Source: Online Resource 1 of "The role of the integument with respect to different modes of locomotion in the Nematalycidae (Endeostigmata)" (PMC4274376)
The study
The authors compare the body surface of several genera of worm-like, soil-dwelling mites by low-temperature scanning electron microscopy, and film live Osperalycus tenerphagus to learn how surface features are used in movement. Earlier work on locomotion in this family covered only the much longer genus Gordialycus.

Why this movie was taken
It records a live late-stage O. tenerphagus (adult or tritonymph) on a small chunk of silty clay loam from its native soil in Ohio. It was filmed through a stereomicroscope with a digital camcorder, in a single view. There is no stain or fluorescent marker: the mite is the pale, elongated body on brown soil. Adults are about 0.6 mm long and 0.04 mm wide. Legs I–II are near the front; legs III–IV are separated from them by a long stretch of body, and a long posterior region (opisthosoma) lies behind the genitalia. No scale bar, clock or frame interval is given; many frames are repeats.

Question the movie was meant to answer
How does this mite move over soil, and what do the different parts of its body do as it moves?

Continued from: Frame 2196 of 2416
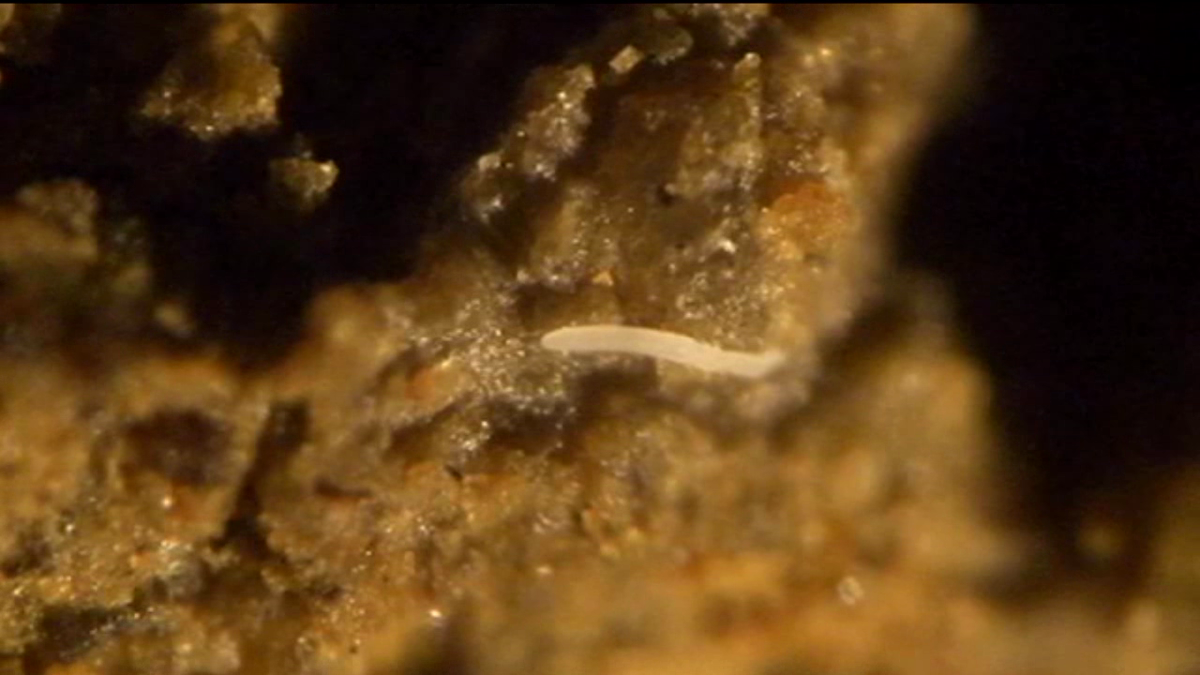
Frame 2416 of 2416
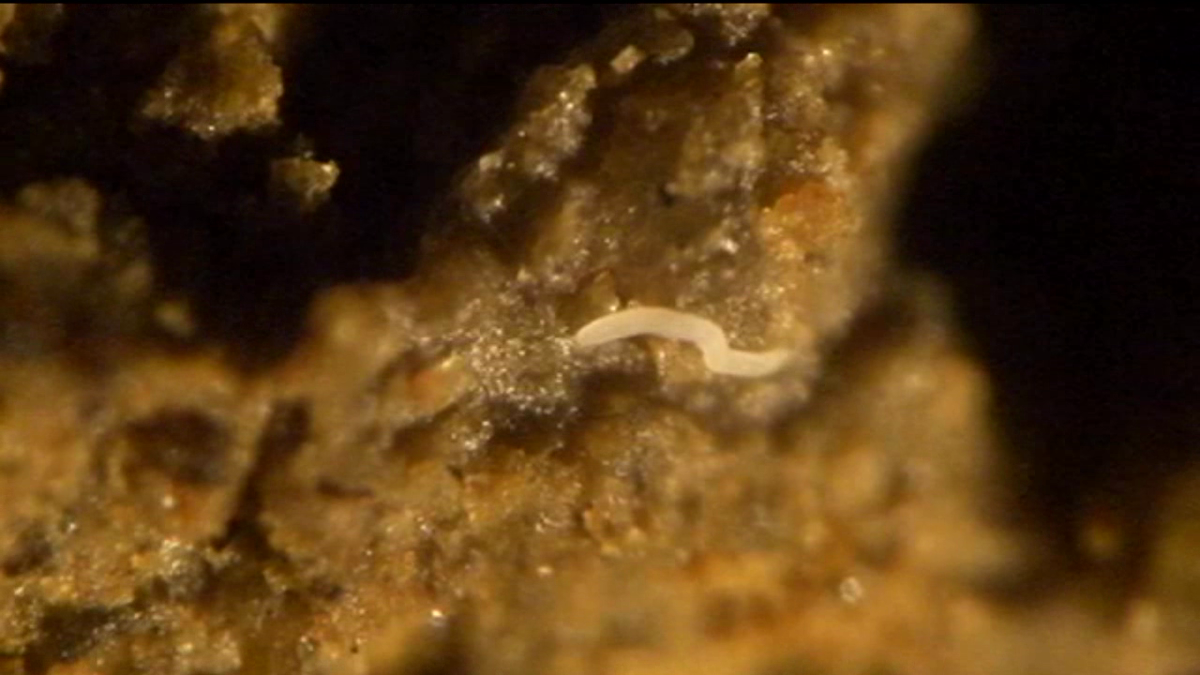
The mite makes its strongest gather of the movie, then loses part of it to backslip. Its rear first continues quickly forward by about 7% of body length, then nearly holds beside the same soil grains while a steep bend forms behind the waist and passes back along the opisthosoma until the body is low and gently curved. Late on, a new bend steepens behind the waist and the opisthosoma's tip is pulled roughly another 12–13% toward the head, bunching the trunk into a tight arch. The tip then slides back about 7% as the opisthosoma lengthens and the arch broadens over it, while the bend behind the waist stays sharp. The head gains about 3%.

Probably muscles along one side hold the bend while lengthwise muscles behind it relax, letting fluid pressure extend the opisthosoma backward over a weak rear grip. The net rear gain of about 13% leaves the mite in the posture that preceded its earlier extension, but the movie ends before any forward push. Trunk reshaping clearly accompanies the movement; the legs' stepping or anchoring role remains unresolved.

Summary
The mite moves by reshaping a soft, fluid-filled trunk: body-wall muscles probably bend and shorten it, while internal pressure stiffens and extends it. Bends form just behind a waist near the hind legs and genital region and pass backward along the opisthosoma. The first such wave (frames 1–51) gained no ground; by frame 166 the rear had been drawn up and the head had crept forward during two more. By frame 411 the head had advanced about a tenth of a body length over a stationary rear, as the waist constriction opened and the body became 5–7% longer. A long phase of bending and front-end probing against raised soil followed (frames 411–1061). The opisthosoma then gathered forward several times (around frames 1061, 1371–1391, 2096, 2196 and 2376), partly or wholly slipping back after most large pulls. The last gather left the trunk sharply bent behind the waist. Between the first and last frames, the rear moved forward by over a third of a body length and the head by about a quarter, so progress was net forward but inefficient. The movie gives no real times, only frame numbers.

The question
The movie answers this partly. The mite combines irregular gather-and-extend movement with rearward bending waves. Frames 271–411 show extension best; frames 1061, 1371–1376, 2196 and 2416 show rear gathers. The waves are clear in frames 1–51, 91–166, 456–506, 1606–1726 and 2246–2346; other arches may be separate contractions. Most waves produce little or no travel here. The opisthosoma is an active part that bends, lifts, is drawn forward, lengthens and serves as an imperfect rear support. In the companion clips of a younger mite, the posterior end is held in place while the front swings in one case, and is dragged after the body in another. The front reaches and probes with slender appendages, probably front legs, sometimes while the trunk is still (frames 716–756 and 1126–1216). Small projections where legs III–IV should be appear when the body is suitably turned (frames 1026–1141 and 1756–1796), but stepping, leg anchoring and the grip of surface features cannot be resolved.

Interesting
First, the rear repeatedly slips back after large gathers (after frames 1061, 1406, 2096 and 2376). Rear grip may be weak on open soil but better between pore walls. I am fairly confident of the slip, less of its cause. Filming mites in channels of different widths and wall textures would test this.

Second, the waist stays narrow for about 300 frames, whatever the bend beside it, and opens just as the head jumps forward and the body lengthens (frames 321–351). A companion close-up is titled as showing constriction of this same region. Pinching and releasing it could control how fluid pressure is shared between front and rear. The timing is clear but seen only once, so the cause is a guess. Tracking body width and length together over many reaches would test it.

Third, the head end repeatedly hooks, dips and reaches against raised soil, often without advance (frames 756, 1126–1216, 1376 and 1811). It may be sensing a route, seeking a hold or simply blocked. The movement is clear; its purpose is a guess. High-magnification side views, with and without an obstacle, could identify the appendages and show whether contact precedes a gather or a change of course.

